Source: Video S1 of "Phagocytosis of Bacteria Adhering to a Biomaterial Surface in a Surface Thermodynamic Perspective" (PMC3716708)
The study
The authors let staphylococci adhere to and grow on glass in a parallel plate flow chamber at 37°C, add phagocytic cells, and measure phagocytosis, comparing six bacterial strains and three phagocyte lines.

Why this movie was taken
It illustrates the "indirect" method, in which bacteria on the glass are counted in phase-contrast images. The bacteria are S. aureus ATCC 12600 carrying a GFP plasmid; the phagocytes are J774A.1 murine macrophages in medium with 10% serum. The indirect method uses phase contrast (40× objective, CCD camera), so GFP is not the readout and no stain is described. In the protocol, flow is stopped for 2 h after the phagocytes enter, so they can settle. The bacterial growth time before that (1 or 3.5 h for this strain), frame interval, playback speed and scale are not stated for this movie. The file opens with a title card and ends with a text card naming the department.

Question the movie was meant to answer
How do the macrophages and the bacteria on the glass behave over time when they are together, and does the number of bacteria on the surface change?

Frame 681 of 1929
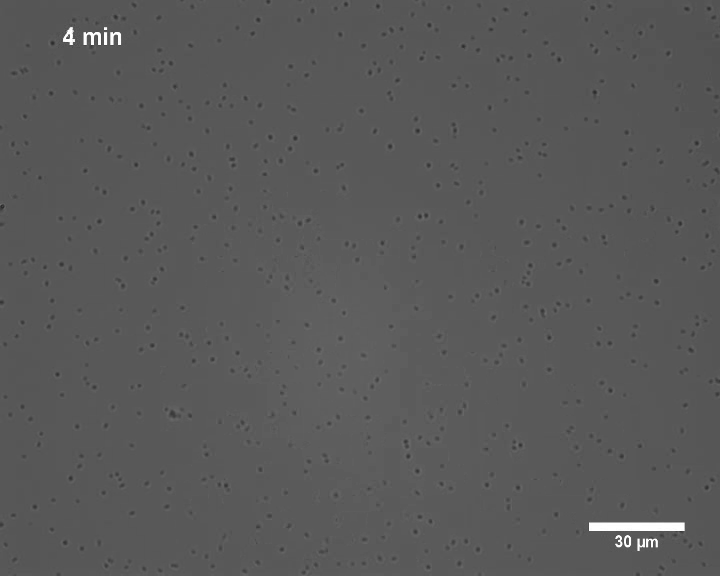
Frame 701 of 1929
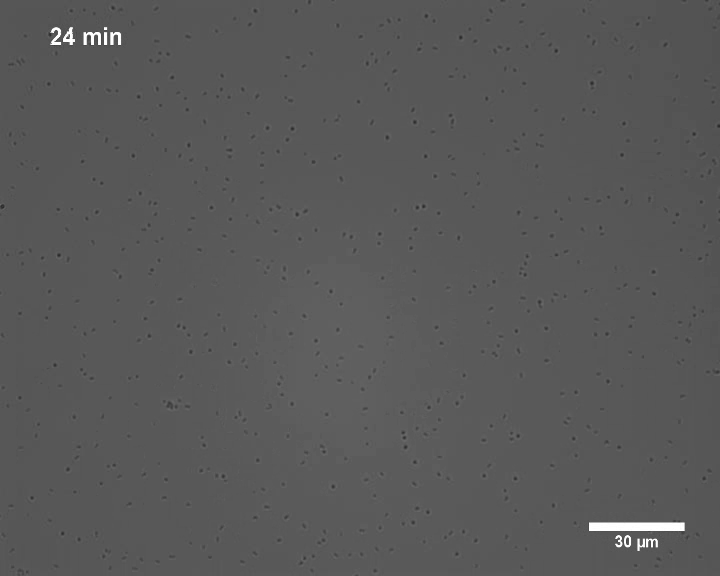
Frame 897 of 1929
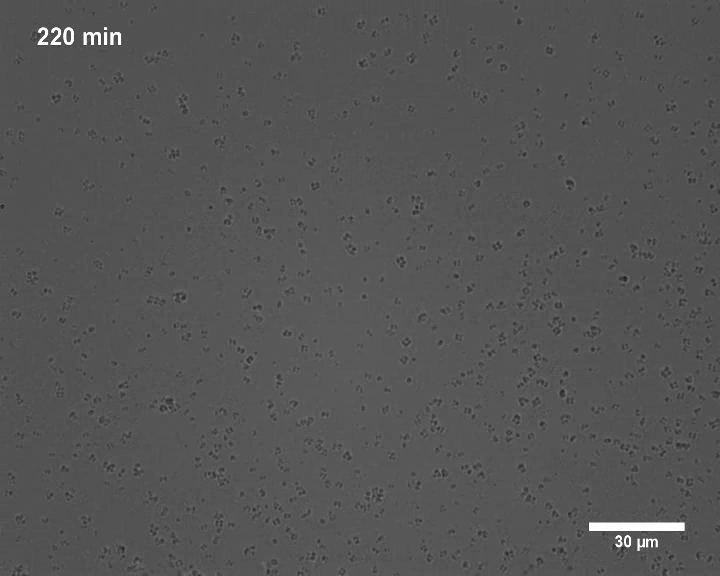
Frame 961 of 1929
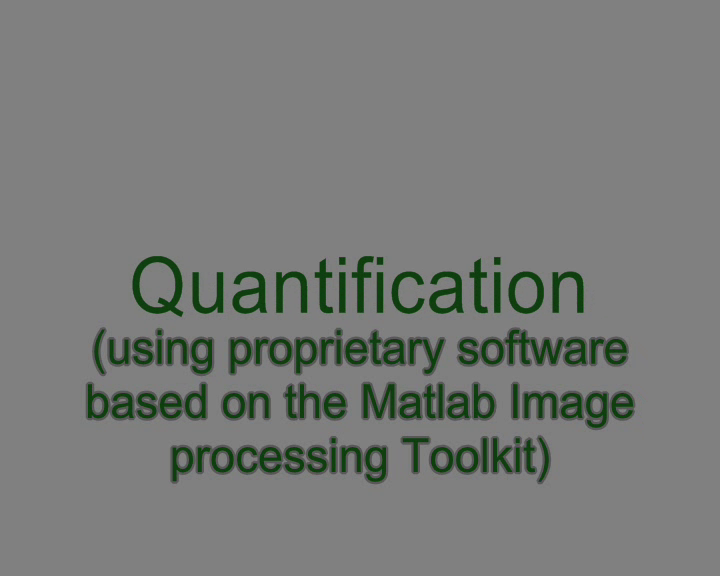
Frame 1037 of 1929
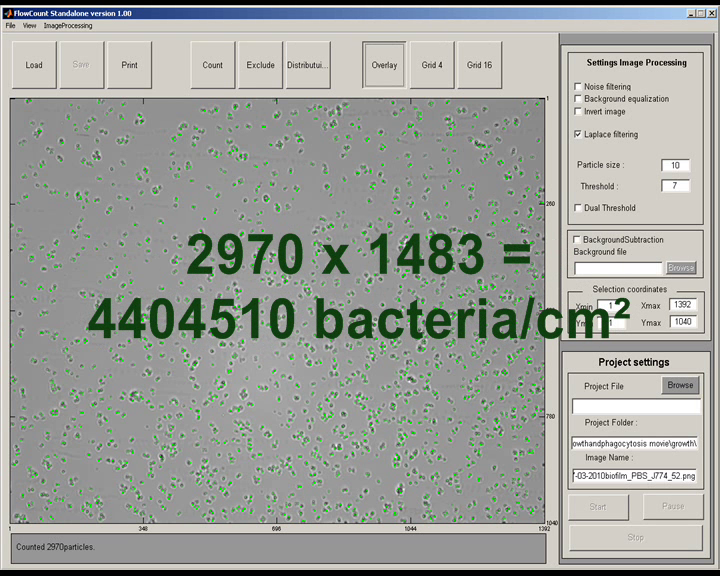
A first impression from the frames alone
Sudden late surge of ready-made staphylococcal groups after about two quiet hours. Separate spots stay near 600 until about 120 min. They then rise from about 800 to 1,400 between 192 and 208 min, and many additions are pairs, trios or quartets on glass that was bare one image earlier. A 1.75-fold rise in 16 min is too fast for S. aureus division, and the gain is uneven across the field. This suggests a pulse of daughters or clumps shed upstream, or growth in the recirculating broth, redepositing on the glass. A flow change or passing bubble is another possible cause. If so, surface 'growth' in this assay is partly immigration.

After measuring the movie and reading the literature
Late bacterial "growth" on glass is largely arrivals
In one field of the movie's growth step, 226 of the 869 bacterial spots and groups seen at 200 minutes had appeared within eight minutes on glass bare at 192 minutes, so much of this late rise is landing from the liquid rather than division on the spot.

This rests on one field from one run. No flow log, outflow count or repeat exists, so where the newcomers came from is untested.

The step is labelled growth of adhering S. aureus in TSB. For two hours residents mostly thicken in place: between 44 and 88 min only 7 of 538 units sit on previously bare glass, 6% of the gross gain in dark area. From about 150 min newcomers become commoner, doubling roughly every 30 min. Then 71 appear in one 4-min image and 166 in the next, against 23 and 26 on that trend. Over 192-200 min, 226 of 869 units are newcomers and make up 72% of gross gain; sites already occupied make up the rest.

Their sites were blank in eight earlier images, and the count holds across thresholds. Residents stay in place with slightly less contrast, which argues against refocusing or a field jump. Counted as units, distances from older bacteria match random landing at 196 and 200 min (71 of 108, 166 of 267; p = 0.76, 0.52). The adhesion step, a known landing process, looks similar.

Several results narrow the story. Only 56 of 166 newcomers at 200 min are resolved as two or more cells, so "ready-made groups" fits a third. A stricter distance rule leaves 122 (10 px) or 37 (15 px) of the 226. Counted as spots, there is a close-range excess, and the landing test fails at 204 min, when blur and compression noise are also worse. The claimed regional bias is weak. About half of the 200 min newcomers have no spot there 4 min later, so landing is partly reversible, or some were still moving.

Upstream shedding, growth in tubing or broth, or settling during a flow change would look alike here. A 0.4 µm image step in the 200 min interval hints at a disturbance, though arrivals were already raised at 196 min.

The paper treats this phase as growth; the figures opened plot no time course of it. The movie is a composite of differently dated files. The nearest result is E. coli at 7 s-1, where upstream reattachment after about 280 min accelerated apparent growth. What remains is an earlier, sharper staphylococcal case, and a caution that end-point counts can mix division with landing. Single-pass sterile medium with a flow log and counts along the flow axis would decide the source.

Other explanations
1. Division on the spot: real (28% of gross gain at resident sites over 192-200 min, 94% at 44-88 min), but cannot fill blank glass 2 µm from any neighbour in 4 min. Main cause 0.07.
2. Residents moving within the field: 37 units lost over 192-200 min against 226 newcomers, so it supplies at most about one in six. Main cause 0.02.
3. Focus revealing hidden cells: persistent founders lose contrast slightly (17.8 to 15.9) while blank sites go from 0.3 to 14.2. 0.02.
4. Field jump or splice within the growth clip: 69% of 128 min founders still matched at 200 min. Excluded.
5. Codec noise: rises (0.51 to 1.14); cannot give threshold-robust, full-contrast units at 196-200 min, but may well inflate 204 min onward. 0.01 for the main rise.
6. Bubble: residents are not stripped; a bubble elsewhere in the chamber or tubing, or a brief flow stop, is not excluded and would be one possible source of the arrivals.

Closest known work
PMC11263347 (opened; E. coli, 37°C, 7 s-1): "significant reattachment of bacteria from upstream regions occurred after about 280 min, causing an acceleration of the attached population growth". SAME: low shear, late acceleration from landing. LEFT AS NEW: S. aureus on glass at 11 s-1, about 80 min earlier on the clip's clock, most of the jump in two 4-min images, one third of newcomers resolved as two or more cells, about half gone in 4 min. The upstream source shown there is not shown here.
PMC6637047 (opened): S. aureus in microchannels; free suspended cells always present, clumps shed and roll downstream. Later stage; no landing counts in passages read.
PMC6960292 (opened): S. aureus exodus, cells leaving a mat; about departure, and no mat is seen here.
PMC12844980 (abstract only): growth, exodus and regrowth of S. aureus coverage under flow; arrivals not separated in the abstract excerpt seen.

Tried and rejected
My earlier figure of 84% was newcomer area over NET gain; it ignored losses, and the same ratio gave 1.01 and -0.11 in other windows. It is replaced by 72% of GROSS gain. My earlier wording that most newcomers were ready-made groups is withdrawn: 56 of 166 are resolved as such.
Rejected as main cause: division, movement of residents, focus, field jump, codec noise. Strong lower-right bias not supported. Flow streaks could not be read through compression blocks. Recirculating broth is not stated in Methods. Literature searches 18, 20, 21, 26-28, 32, 34 gave no closer staphylococcal case.

